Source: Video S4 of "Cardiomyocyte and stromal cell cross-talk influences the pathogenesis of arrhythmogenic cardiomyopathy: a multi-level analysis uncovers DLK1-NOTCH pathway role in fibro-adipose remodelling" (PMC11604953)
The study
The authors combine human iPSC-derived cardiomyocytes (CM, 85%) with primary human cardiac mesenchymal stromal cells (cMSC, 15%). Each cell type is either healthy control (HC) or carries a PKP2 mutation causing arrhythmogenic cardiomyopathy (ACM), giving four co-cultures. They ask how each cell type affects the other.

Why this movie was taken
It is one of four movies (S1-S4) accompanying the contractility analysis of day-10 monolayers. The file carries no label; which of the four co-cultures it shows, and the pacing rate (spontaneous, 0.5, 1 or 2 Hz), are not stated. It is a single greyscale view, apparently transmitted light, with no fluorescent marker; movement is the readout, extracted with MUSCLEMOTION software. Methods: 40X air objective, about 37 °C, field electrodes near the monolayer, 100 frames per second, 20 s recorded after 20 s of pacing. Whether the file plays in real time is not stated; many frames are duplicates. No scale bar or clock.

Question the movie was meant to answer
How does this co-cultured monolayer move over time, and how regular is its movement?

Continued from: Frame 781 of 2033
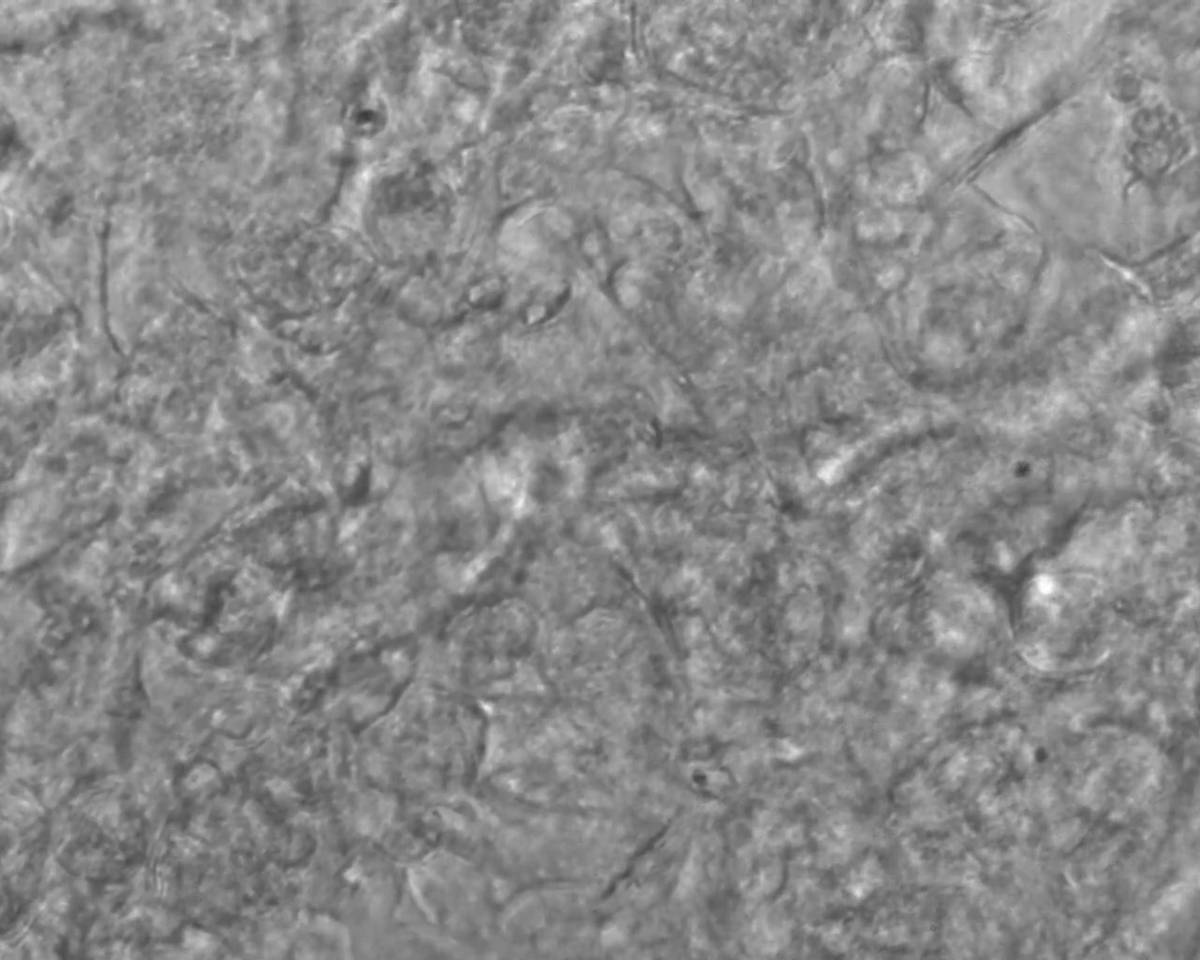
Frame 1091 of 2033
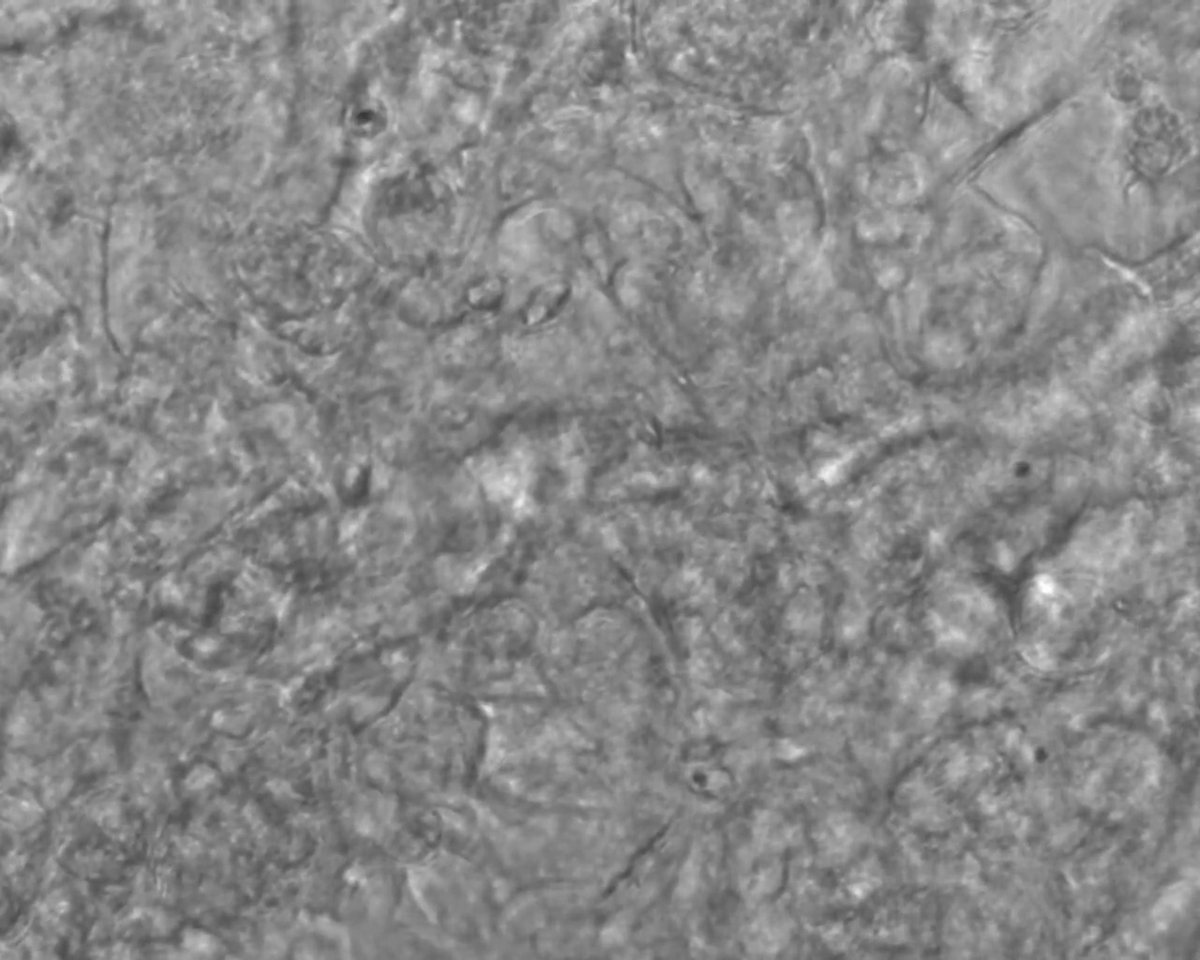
The cardiomyocytes change their way of beating: one weaker, briefer single contraction is followed by two paired ones. The beat near frame 819 comes 111 frames after the last main onset and 84 after its second pull, again as if the extra pull had reset the pacemaker. It peaks about 7% lower than the beats before, and its main pull lasts about 18 frames at half height where earlier single beats lasted about 25. The next main beat comes early, after 81 frames, and both it (onset near 899) and the next (near 1000) are followed by a second pull, peaking at 933 and 1033. These begin after just over half the recoil and reach about three quarters of the main peak.

Shorter contraction could reflect a smaller or faster-cleared calcium transient, or a shorter action potential; none is recorded. The change follows within one beat of the lasting alteration in two patches, which may be coincidence.

The sheet relaxes to near rest by about 1065 and holds until about 1089, so no tension is building up. Resting positions on the left have moved by at most about a tenth of a beat and texture is slightly softer, which a small focus change could explain. The two altered patches keep their new form.

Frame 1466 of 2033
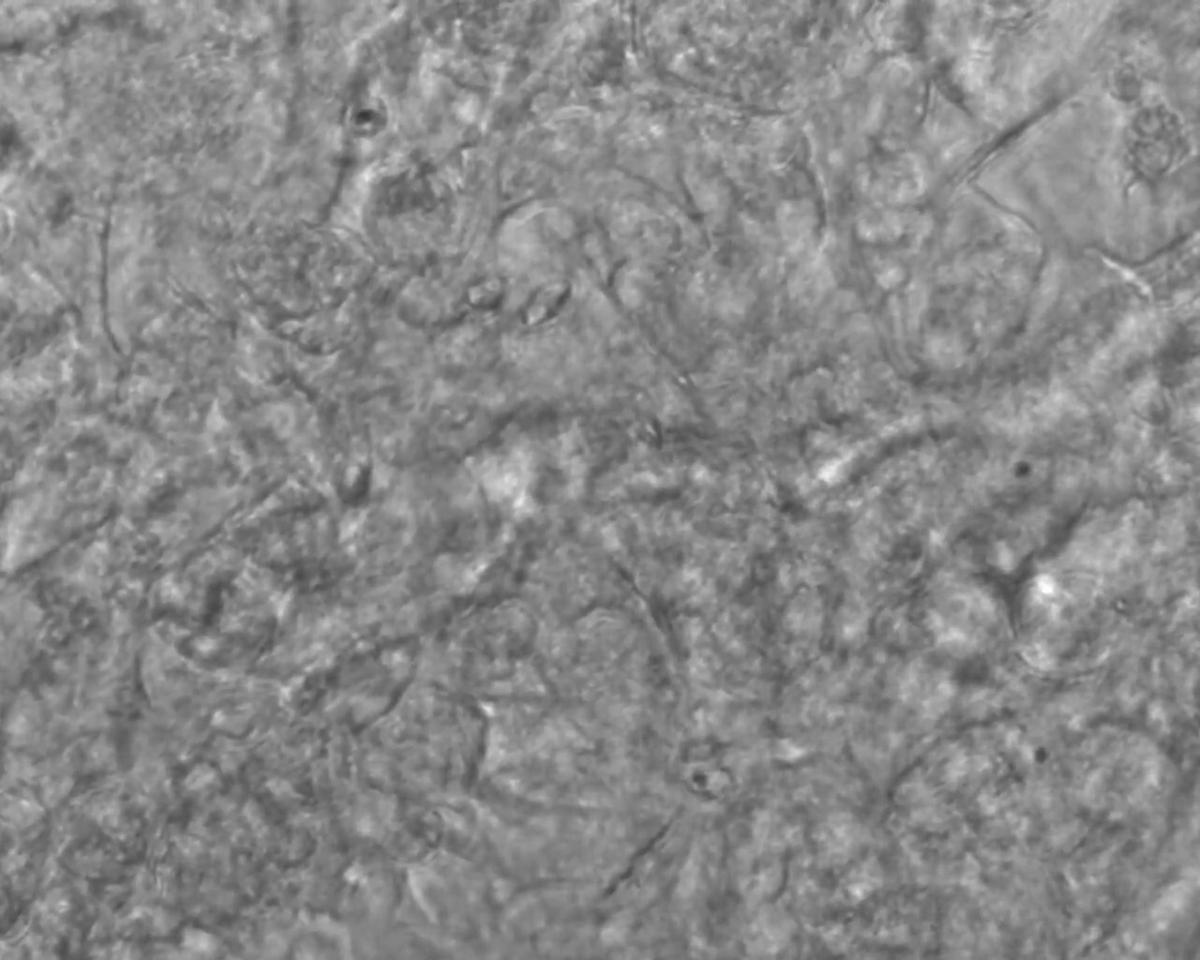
The monolayer settles into a repeating paired beat: every main contraction in this interval is followed by a second one. Main pulls begin near frames 1096, 1194, 1293 and 1391, and second pulls 31 to 35 frames after each, at about three quarters of the main strength. In the last pair the sheet peaks at 1397, is more than four fifths relaxed by 1421, is pulled in again to 1433 and nears rest by about 1461.

The second pull now starts after more of the recoil is finished, with about 23% of the main displacement left at first and 17% by the last pair. Cells that have nearly relaxed have cleared much of their calcium, so a late spontaneous calcium release, a delayed afterdepolarisation or a re-entering excitation all fit better than simple prolongation of one contraction. The second pull has the same direction and spread as the first and rises at about the same moment across the moving tissue, so it is probably not just a slow neighbour within view.

Main onsets are 95 to 99 frames apart, steadier than before. Spontaneous iPSC-cardiomyocyte clusters vary by about 3% on average (PMC6773847), so this steadiness does not require pacing. At 1466 the borders hold their resting places, with no visible tearing.

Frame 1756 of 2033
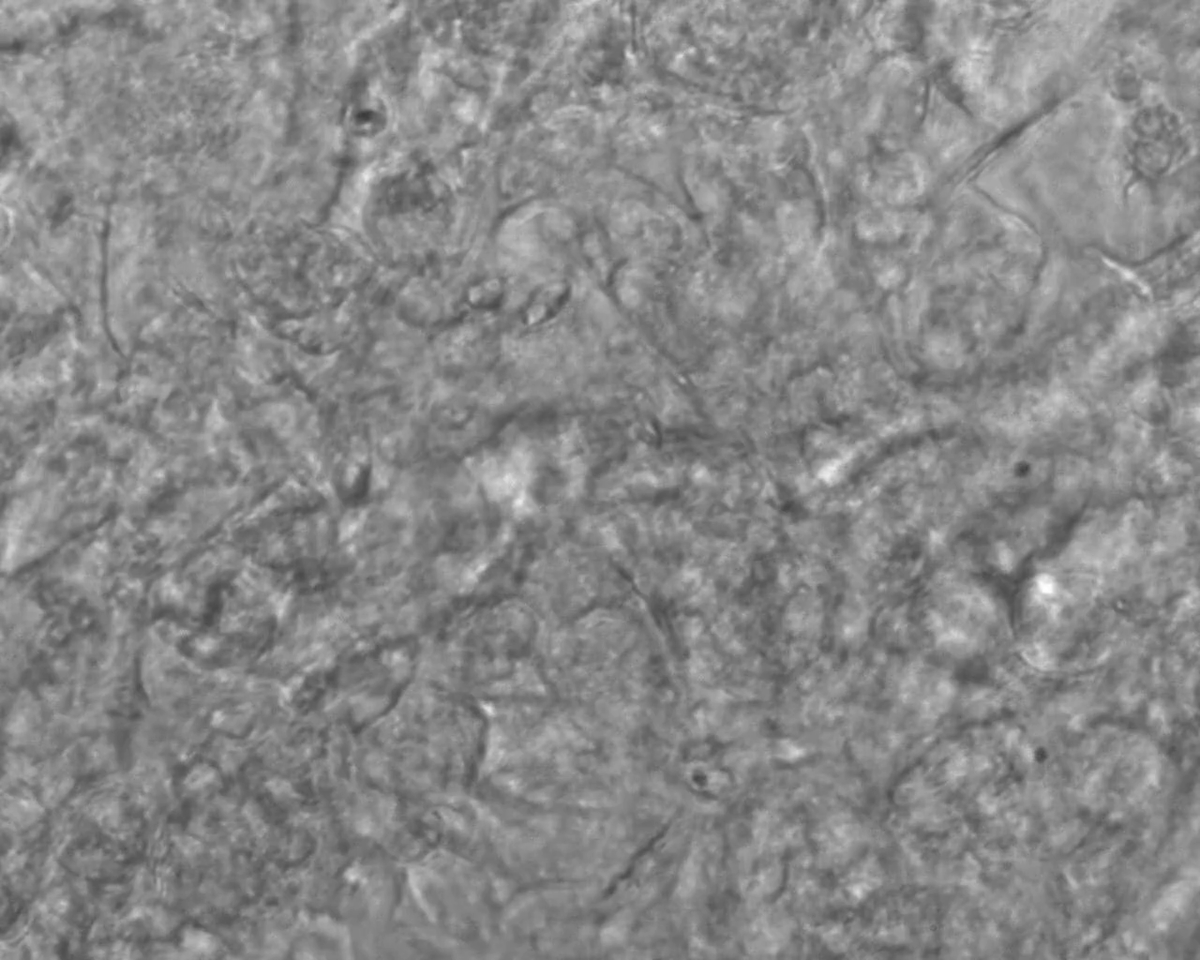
The paired beat persists, and the gap inside each pair widens a little more. Main pulls begin near frames 1490, 1587 and 1680, with second pulls 35 to 37 frames later. In the last pair the cells peak near 1689, have lost more than four fifths of the displacement by 1713, are pulled in again to a peak at 1725 and are almost at rest by 1753. The quiet time before the next main beat is therefore short, with none of the long diastole that followed the opening beats.

The main pull is now about a fifth smaller than at the start and still brief, near 18 frames at half height, while the second reaches about 76 to 84% of it. Two pulls in each cycle leave less time to refill the calcium store before the next main beat, which could weaken it; desensitised sarcomeres, a fading drive from muscle beyond the view or a slight focus change are alternatives. Resting position is kept, so the smaller pull is not incomplete relaxation.

Main intervals are 99, 97 and 92 frames. Exactly 100 frames per cycle would place the last onset about 50 frames later, so the sheet is not following a strict 1 Hz stimulus at the stated recording rate. A slightly faster intrinsic pacemaker, or altered playback timing, would fit.

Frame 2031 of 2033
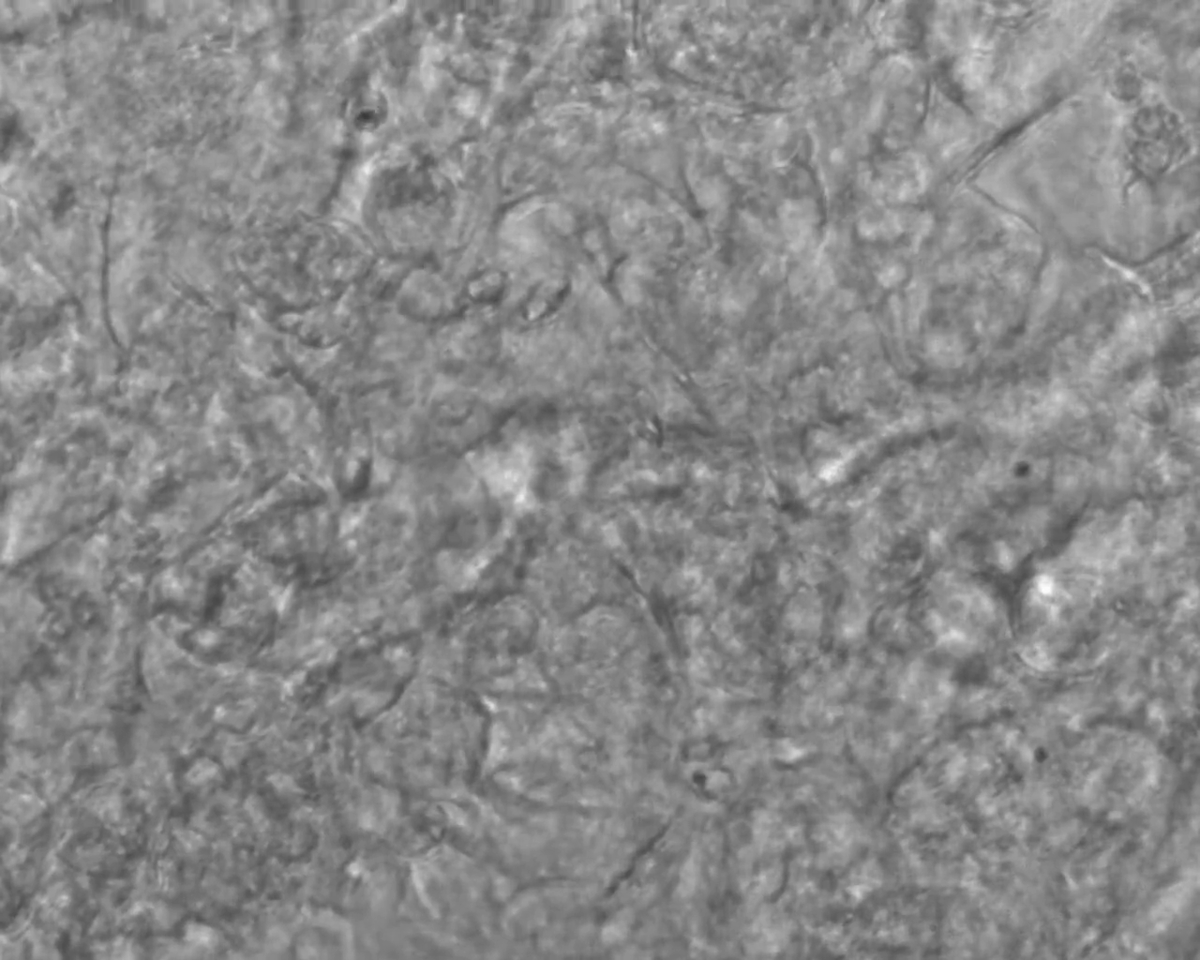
The cardiomyocytes are still beating in pairs as the recording closes, and the file ends while they relax from a second pull. Main contractions begin near frames 1779, 1877 and 1978, each followed by a second 37 to 39 frames later that reaches 82 to 86% of the main pull. The last main pull peaks at 1985, has lost nearly nine tenths of its displacement by 2009, and the second peaks near 2021. At 2031 more than half of that second displacement remains, so the longer, darker process seen then reflects a contraction in progress, with no sign of permanent shortening.

The second pull now starts from near rest, after about 85 to 90% of the recoil. That places it late enough for a delayed afterdepolarisation, a spontaneous calcium release or a re-entering excitation; electrical and calcium recordings would be needed to choose.

Main intervals are 98 to 101 frames, and 21 main beats span the whole recording. The main pull is steady at about four fifths of its opening strength. Borders stay attached without visible tearing, and the smooth right side again moves little. The motion cannot reveal conduction, pacing or which partner carries mutant PKP2.

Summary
Cardiomyocytes shorten when excitation releases calcium onto their sarcomeres, then lengthen as calcium is cleared and the stretched matrix and cell contacts recoil; stromal cells share this mechanical network. This sheet first pulls just before frame 26, peaks near 41 and is almost at rest by about 86. Its left side slides mainly along the long border, while the right barely moves. Early beats are single, apart from doublets peaking near 417 and 441, and 717 and 741. During the second doublet two roughly cell-sized patches change form and do not recover. The next beat, near 819, is single but weaker and briefer, and from about 899 every main contraction is followed by a second. The file ends during one of these second pulls. Twenty-one main beats occur, on average 97 frames apart, roughly 1 Hz at 100 frames per second. The main pull ends about a fifth smaller than it began. No tearing is visible.

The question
The movie answers this largely for motion. The monolayer contracts and recoils repeatedly, but not regularly: single beats 92 to 97 frames apart, two isolated doublets with main intervals of 81 to 115 frames around them, then a stable paired pattern with main beats 92 to 101 frames apart. The second pulls involve the same tissue as the first, so this is not confined to the upper left margin. The three companion movies show one contraction per cycle at a steady spacing near 100 frames, so pairing is peculiar to this recording. Pacing, genotype, force and electrical rhythm remain unresolved, as does true timing if playback was altered.

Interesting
First, the second contractions could be aftercontractions from spontaneous calcium release or afterdepolarisations, or re-entry. PKP2-deficient mouse cardiomyocytes show early and delayed calcium after-transients (PMC5524637), but genotype here is unknown. I am confident of the movement, not its cause. Simultaneous voltage and calcium imaging would separate these; blocking ryanodine receptors would test calcium release.

Second, the delay from main to second onset grows from about 28 to 38 frames, and the second pull moves from mid-relaxation to near rest. After each isolated doublet the next main beat comes 84 to 87 frames after the extra pull, as if it had reset a pacemaker. That, with intervals that do not lock to 100 frames, favours spontaneous beating or failed capture over fixed 1 Hz pacing. Confidence is high for widening, moderate for resetting. A stimulus record would test both.

Third, two patches changed for good one beat before contraction shortened and two before pairing became constant. Local injury or hypercontraction might have altered excitability, or the timing may be chance; viability and calcium dyes could tell. The weak motion on the right may reflect stromal anchorage, weak muscle or balanced forces; cell-type staining and traction-force mapping could identify its cause.

